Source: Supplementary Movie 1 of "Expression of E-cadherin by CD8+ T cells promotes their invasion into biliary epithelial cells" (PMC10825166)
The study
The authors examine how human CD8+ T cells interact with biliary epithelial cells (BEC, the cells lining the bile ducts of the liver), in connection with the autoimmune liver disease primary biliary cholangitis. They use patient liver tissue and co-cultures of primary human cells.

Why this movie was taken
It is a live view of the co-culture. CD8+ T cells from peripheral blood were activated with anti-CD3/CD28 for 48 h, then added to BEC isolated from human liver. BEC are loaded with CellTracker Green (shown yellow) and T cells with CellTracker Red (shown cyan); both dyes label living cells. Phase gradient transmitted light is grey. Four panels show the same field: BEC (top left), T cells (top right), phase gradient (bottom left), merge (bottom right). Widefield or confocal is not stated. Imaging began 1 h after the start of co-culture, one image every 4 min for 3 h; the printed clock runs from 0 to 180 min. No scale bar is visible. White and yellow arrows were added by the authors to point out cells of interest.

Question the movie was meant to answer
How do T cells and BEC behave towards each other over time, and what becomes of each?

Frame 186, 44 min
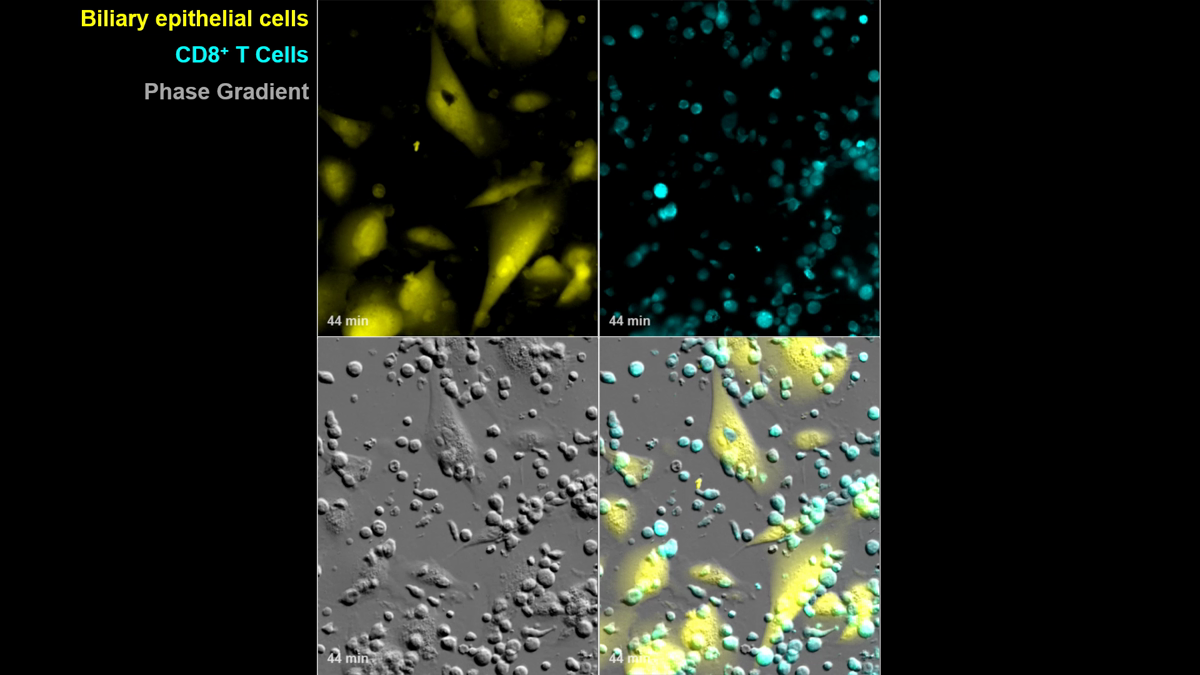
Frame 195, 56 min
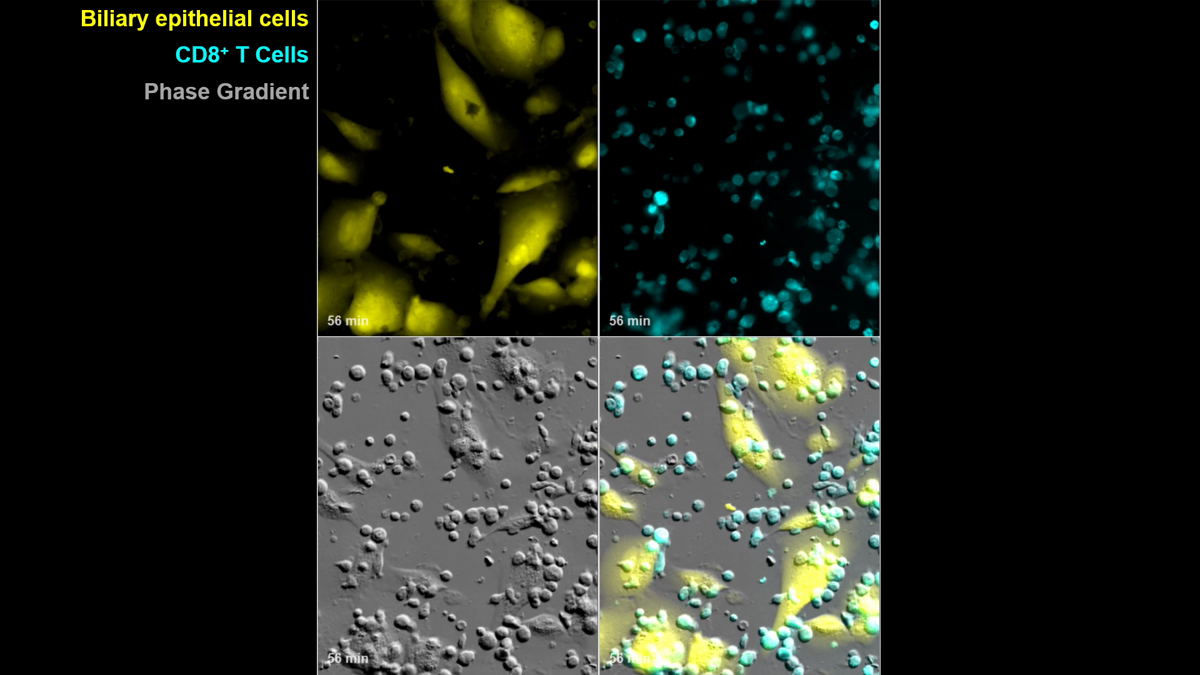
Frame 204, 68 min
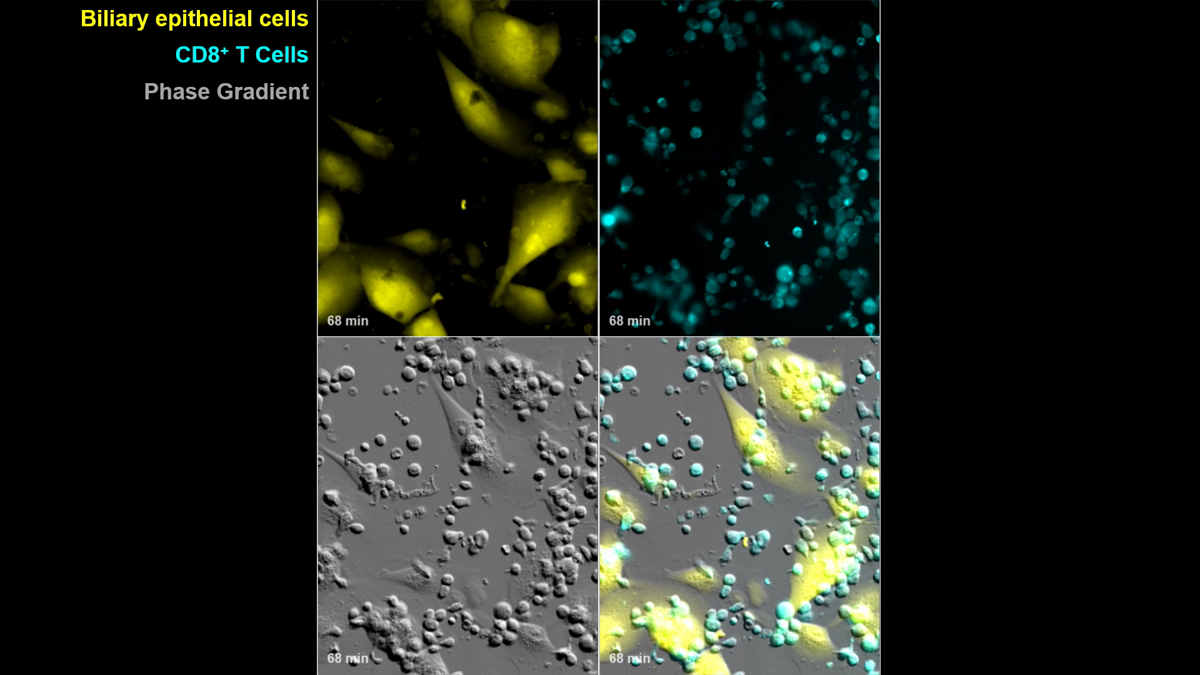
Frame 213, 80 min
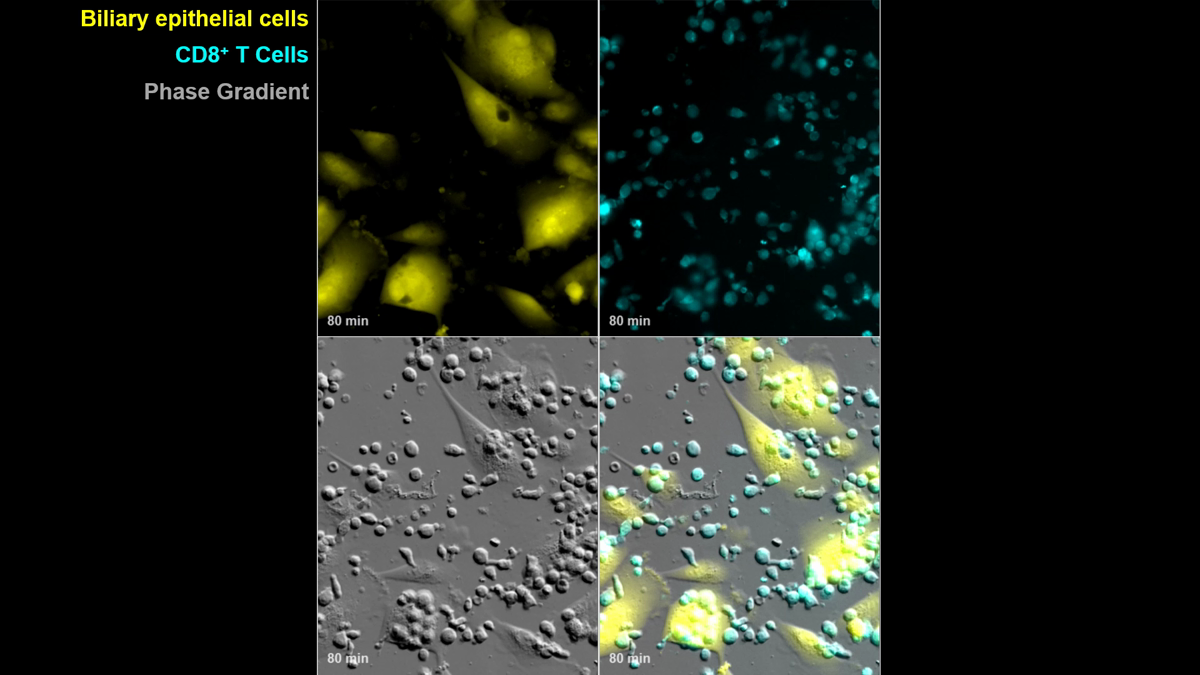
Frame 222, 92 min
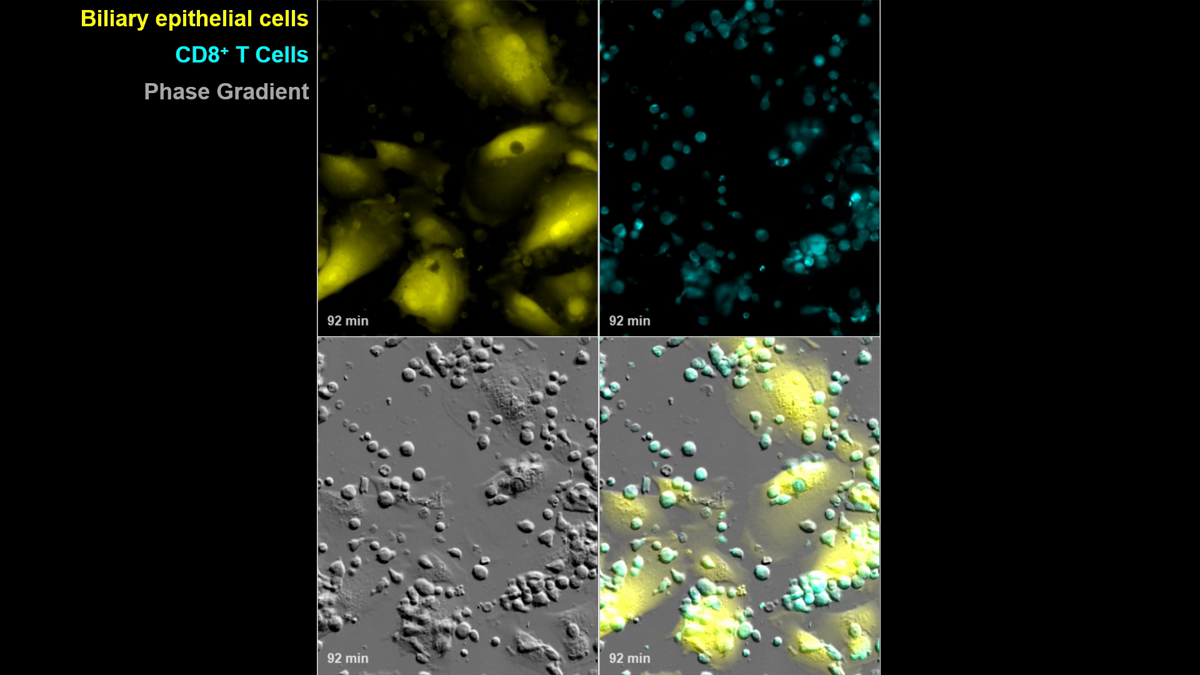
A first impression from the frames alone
The occupant's long axis lies oblique to its host's, which suggests it changes shape by itself. Seen: at 104 min the gap is about twice as long as wide, and it lies across the direction of the host's pointed process. At 120 min it is again elongated at an angle to the stretched host, with a side projection. Between these times it rounds up while the host keeps its elongated form. Inference: passive stretching by the host should align the occupant with the host axis and track host elongation, so the mismatch favours a living T cell with its own cytoskeletal activity. It would also fit a T cell crawling beneath, or local indentation by the nucleus.

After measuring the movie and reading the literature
T cell in a host cell changes outline
In one bile-duct cell, the dark gap that marks a T cell stretched and rounded up within minutes without following the host's own stretching, but the movie cannot show whether the T cell did this itself, was pressed by neighbours, or was briefly joined by a second cell.

What is missing comes first. The claim that the T cell reshapes itself needs an actin or viability reporter, an inhibitor or dead-cell control, and a z-stack. The movie has none, so cause and position stay untested. All counts below concern one T cell in one host.

What is seen is firm. The dark gap in the host dye was twice as long as wide at 104 min (aspect ratio 1.97), nearly round at 116 (1.13), long with a side projection at 120 (2.36) and round at 124 (1.16), stable over three segmentation levels. The host body stayed near 2.1 from 112 to 124 min. From 156 to 180 min the gap stayed at 1.04-1.25.

The gap was elongated in 13 of 27 frames and more than 30 deg off the host in 10 of 13, about what random directions would give. The angle at 104 min is 68 deg against the bright body and about 50 deg with the dim lamella included. So the occupant is not aligned with its host, but no special oblique direction is shown. Passive stretching along the host axis is unlikely. Full independence is not shown either: at 92-136 min the gap tends to be longer when the host body is rounder (rho -0.64, n=12).

Two results weaken the self-movement reading. Outlines are more ragged when other T cells lie over the host (p 0.012), although elongation itself is not (p 0.36). And in the frames on which the claim rests, the gap has two lobes. At 120 min the T-cell dye shows two peaks with host dye rising between them; at 104 and 108 min dye and darkness peak at opposite ends. A peanut-shaped single cell is possible, but so is a second T cell pressing in. Shading alone is unlikely: 1 of 127 overlying T-cell sites darkened host dye strongly.

Inside or beneath is also open for this cell: the gap was fully black at 20-36 min. The authors show enclosed T cells in fixed and in detached BEC.

Repetition is thin. Three other gaps in the field were measured; one, for a single step, had a usable host outline, and it may have been entering. The other movies opened are fixed stacks.

The paper plots eccentricity of internalised cells (Fig 3g) and shows this same cell at entry and end (Supplementary Fig 1). Live movement inside hosts is what emperipolesis was named for and is filmed in megakaryocytes. What remains new is a 4-min shape record of one cell.

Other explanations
1. Two T cells, or one T cell plus a second pressing in, seen as one lobed gap (about 25%, raised after the profile test). For: at 104 and 108 min the T-cell dye peaks at one end (119, 97) while the darkest part of the gap at the other end has little (about 31, 29); at 120 min the dye has two peaks (88 and 61) and host dye rises between them (35, 52, 40). Against: a tilt in host brightness explains part of this at 104-108; one peanut-shaped cell can look the same; a single gap exists before and after.
2. Local host force or pressure from T cells above (about 20%). For: solidity falls with phase relief (rho -0.48, p 0.004, n=35; covered vs clear p 0.012); 104 and 120 min are covered. Against: ratio does not differ between covered and clear frames (p 0.36). Only 1 of 127 overlying sites darkened host dye by more than 0.3, and it lay at the upper BEC's gap, so shading is unlikely; pressure is untested.
3. Passive stretching by the whole host along its axis (under 5%): contradicted by checks. Nucleus moulding or segmentation error (under 5%): stable over three levels; the spot taken as nucleus lies 13-18 px to one side, but its tracking fails at 128 min.
Separate question, inside or beneath: beneath is about 25% likely. The gap is black at 20-36 min (depth 0.99-1.0), as for a through-hole or a cell under a thin sheet; display clipping may add. The authors' fixed cells, including BEC detached from the dish, show T cells inside (Fig 2f, Supplementary Fig 2), but not this one.

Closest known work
Nearest: PMC10825166 (source, opened). Same cells and this very T cell; static eccentricity and irregular shape reported. Left as new: the 4-min time course and the lack of alignment with the host, in one cell.
PMC6494422 (opened, passages): live neutrophils pass through megakaryocytes, extend protrusions into the cytoplasm and leave motile; other cell pair, no host-axis comparison in what I read.
PMC7247839 (opened, passages): review; emperipolesis was named for movement of live cells after internalisation.
PMC7057271 (opened, passages): CD4 T cells stay inside hepatocytes for over 22 h, many metabolically active; no shape dynamics in what I read.
PMC12524069 (opening only, not opened): entosis driven by inner-cell actomyosin.

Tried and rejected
- Host outlines at low thresholds merged with neighbours and were dropped there; the same happened for the upper BEC at 176-180 min.
- First gap segmentation failed at 16, 84, 88 and 140-148 min; the second leaked at 60 and 64 min, where the first was used.
- In other BEC, segmentation failed at lower 68 and 80 min.
- Gap position relative to the host nucleus: spot tracking jumped, no claim.
- Cyan in a ring around the gap does not explain shape (rho -0.28, p 0.10).
- My earlier word 'uncoupled' is withdrawn because of the negative correlation.
- p values ignore autocorrelation between frames.
- Searches gave no report of inner-cell orientation against the host axis in titles or openings; this is a limited search.

